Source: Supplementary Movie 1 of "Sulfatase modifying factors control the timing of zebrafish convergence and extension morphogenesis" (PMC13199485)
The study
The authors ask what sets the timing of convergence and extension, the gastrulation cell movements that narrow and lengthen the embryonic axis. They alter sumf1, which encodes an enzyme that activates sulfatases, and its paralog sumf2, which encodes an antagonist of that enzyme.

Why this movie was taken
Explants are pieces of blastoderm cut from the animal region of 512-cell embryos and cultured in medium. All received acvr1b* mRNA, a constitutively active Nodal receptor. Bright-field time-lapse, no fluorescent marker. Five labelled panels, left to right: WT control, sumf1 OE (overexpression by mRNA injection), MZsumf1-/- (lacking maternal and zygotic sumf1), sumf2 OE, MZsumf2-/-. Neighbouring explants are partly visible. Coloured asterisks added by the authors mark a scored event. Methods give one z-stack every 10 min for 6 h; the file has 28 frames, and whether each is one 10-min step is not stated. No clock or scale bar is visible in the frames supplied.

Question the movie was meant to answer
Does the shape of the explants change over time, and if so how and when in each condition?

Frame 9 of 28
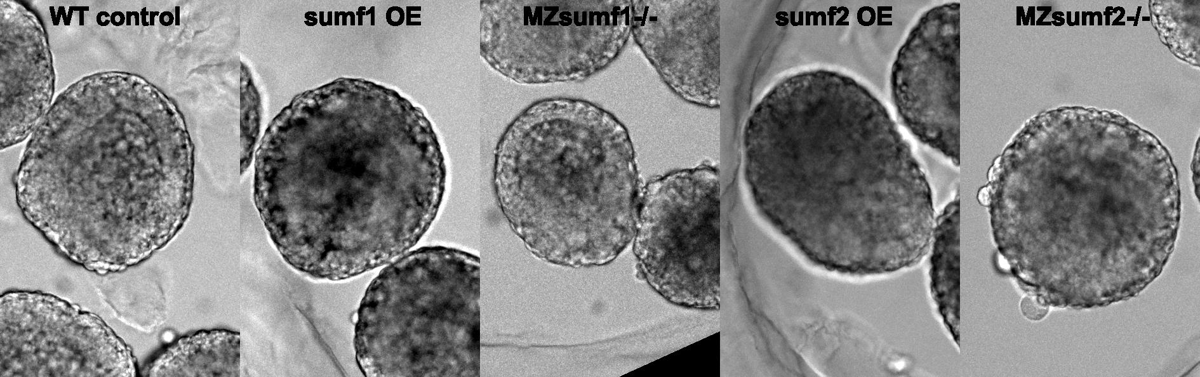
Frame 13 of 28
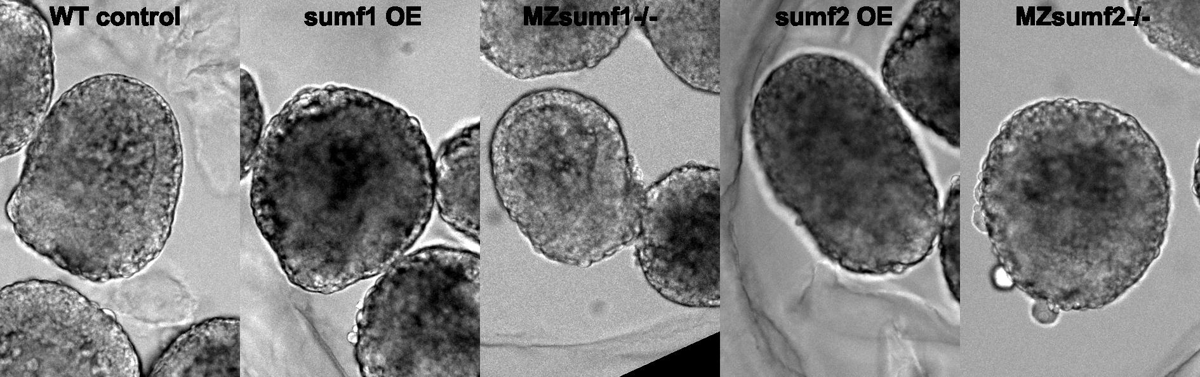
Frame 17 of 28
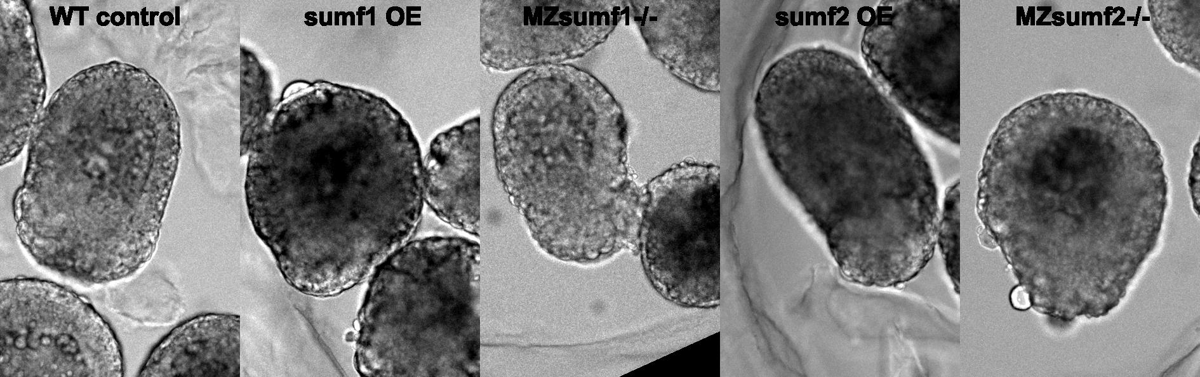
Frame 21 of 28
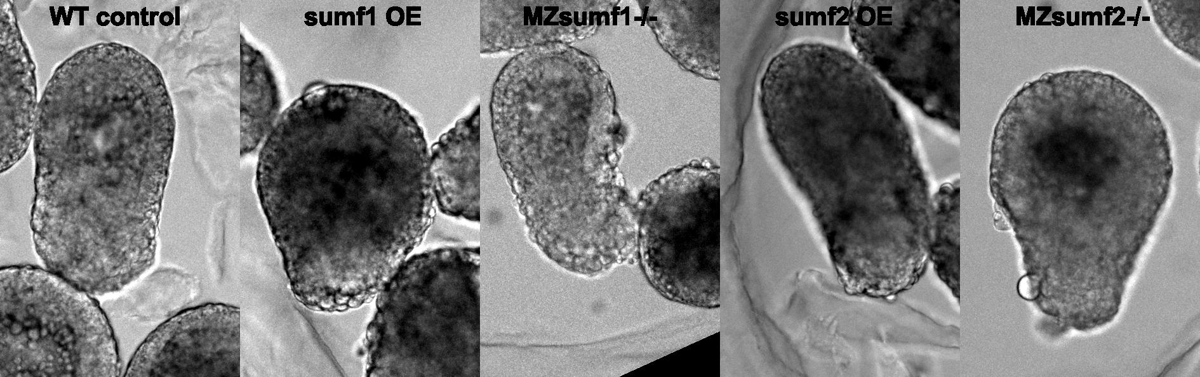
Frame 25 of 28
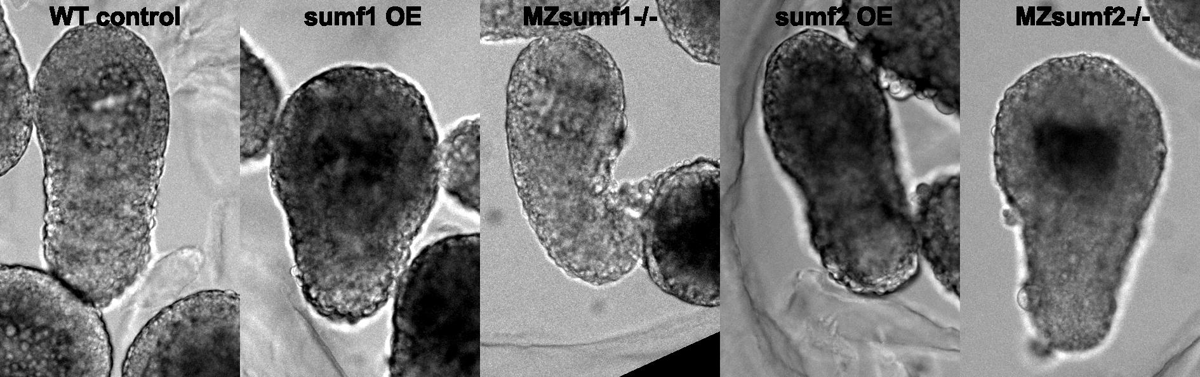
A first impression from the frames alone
Early and late explants take different shape routes: whole-body oval versus direct tapering from one pole. Seen: sumf2 OE, WT and MZsumf1-/- first lengthen over most of the body as ovals, and a narrower stalk, tip or bend appears later. MZsumf2-/- and sumf1 OE stay almost round, then taper from one pole while the other end stays wide and round. So the conditions may differ in where convergence begins as well as when. Inference: if raised sulfatase activation restricts ligand spread or matrix change, only one region may become competent to converge. Alternatively, late explants start after head and stalk tissues have already segregated, so the route follows from timing alone. There is one explant per condition, and neighbours flatten some flanks.

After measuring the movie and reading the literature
Delayed explants taper; earlier ones vary
All 7 delayed tissue pieces I could look at became pear-shaped from one end, but so did at least 4 of the 12 on-time or early ones, so the proposed rule that early pieces first become ovals does not hold and the cause of the difference is untested.

Zebrafish explants given active Nodal receptor begin as balls and lengthen by convergence and extension. The first reader saw two routes: early explants become ovals and later form a stalk, late ones taper directly from one pole. The tests that matter most, taper against onset in many explants and spontaneously late WT explants, cannot be run on these files, and the tests I could run only half support the idea.

I outlined each explant and compared width along its axis at matched aspect ratio (AR), so that a late explant was not called different merely for being behind. At AR 1.2-1.35, strong taper (T > 0.2) occurs in 3 of 3 explants of delayed conditions (sumf1 OE, MZsumf2-/-, sulf1 OE in Movie 3) and 0 of 5 others. The margin is small (0.23 against 0.18 for sumf2 OE), the cut-off was chosen afterwards, and MZsumf1-/- passes 0.2 by AR 1.5-1.7. Movie 3 WT lengthens about as late as MZsumf2-/- yet tapers little (0.11 against 0.30). Across all 8, taper and onset correlate only weakly (rho about 0.40, by hand). WT ends as a head with a stalk, and sumf2 OE fails to gain projected area as expected, so its axis may be tilted.

The paper's stills sharpen this. By eye, 4 of 4 delayed sequences taper, including WT delayed by chlorate. But so do 4 of 7 on-time or early ones: Fig. 3A WT and MZsumf1-/-, Supp. Fig. 9C WT, and MZsumf2-/- made early by heparan sulfate. WT made early by heparan sulfate is an oval. So 'delayed means pear' holds in 7 of 7 sequences, while 'early means oval' fails in at least 4 of 12. These are author-chosen images read unblinded.

Pear shape is the described normal outcome of WT explants, with mesendoderm in the extension. I favour variation between explants, with contact and viewing angle adding to it (about 50%). That lateness itself favours the pear is a serious rival (33%). A direct sulfatase effect on where convergence occurs is untested and unlikely: no strain, ligand or matrix was imaged.

The paper scores tip onset and roundness, which cannot tell oval from pear. I found no taper analysis in the passages read; Figs 1, 6 and Supp. Fig. 8 were not viewed. What remains new is a modest, testable lead that existing Cellpose outlines could settle.

Red asterisks mark late conditions and green early ones, opposite to the movie captions.

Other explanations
Rival A, lateness itself gives the pear (about 33%): late explants have already separated a round head from a mesendoderm-rich extension. For: 7 of 7 delayed sequences taper, including WT delayed by chlorate; early WT plus heparan sulfate is an oval that bends; sulf1 OE stayed near AR 1.05 to f18 then became a pear, while two cropped neighbours in the same panel lengthened earlier and looked oval; the extension is mostly mesendoderm in related explants. Against: 4 of 12 on-time or early sequences are pears; MZsumf2-/- plus heparan sulfate is marked early and is still a pear; Movie 3 WT.
Rival B, raised sulfatase activity confines convergence to one pole (about 7%): For: the three delayed movie conditions all raise this pathway. Against: untreated WT makes pears, and so does chlorate-treated WT; no strain, ligand or matrix was imaged.
Rival C, contact and projection as the main cause (about 10%): For: WT's tip presses on neighbours in f22-f28, MZsumf1-/- is stuck to one and bends, sumf2 OE touches a neighbour and lacks the area gain, MZsumf2-/- is free and the clearest pear. Against: sumf1 OE and sulf1 OE touch neighbours and are pears; Movie 3 WT is free and is not.
Strain also differs: MZsumf1-/- is TU, MZsumf2-/- and the OE explants are AB.

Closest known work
Nearest: PMC7190352 (opened by keyword): WT zebrafish blastoderm explants round up and become 'pear'-shaped, with a round back and extended tip; the extension lengthens and the non-extended part narrows. Same: the pear route and head/stalk split. Differs: no acvr1b*, no sulfatase change. What is left as new: only the comparison of taper at equal elongation, with all delayed sequences tapering and ovals seen only among non-delayed ones.
PMC10911127 (opened by keyword): the extended part is mainly mesendoderm that narrows and lengthens; BMP signalling there blocks elongation. Same: locally restricted convergence. Differs: no early/late shape comparison found.
PMC7250581 (opened by keyword): ndr2 explants begin extension near 8 hpf; no taper comparison found.
PMC10866519 (opened by keyword): mouse gastruloid outlines measured with shape coefficients and modelled with crawling plus differential adhesion. Differs: mouse, no onset link found.
PMC13752376 (title and abstract opening only): alternative routes of gastruloid elongation set by substrate; different system and cause.

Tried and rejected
Threshold plus watershed outlines merged explants with neighbours. Polar tracking failed for Movie 3 at full scale and was rerun at panel scale; remaining failures (Movie 1 WT f24-f26, Movie 3 WT after f18, sulf1 OE after f26) were dropped or replaced: hand outlines for Movie 3 WT at f21, f24, f28, and a hand-seeded outline for Movie 1 WT f27-f28. Repeated frames: none, adjacent-frame differences 17-25 grey levels. Comparing at equal time was rejected because it confuses lateness with shape. T below AR about 1.2 was not used because the long axis is ill-defined. The reader's 'early = oval' half was rejected on counts; a direct sulfatase effect is unsupported. Still sequences were read by eye, not measured; 2 of the 7 on-time or early ones (MZsumf1-/- control in 9C, WT water in 9E) were irregular and not counted as clear pears.

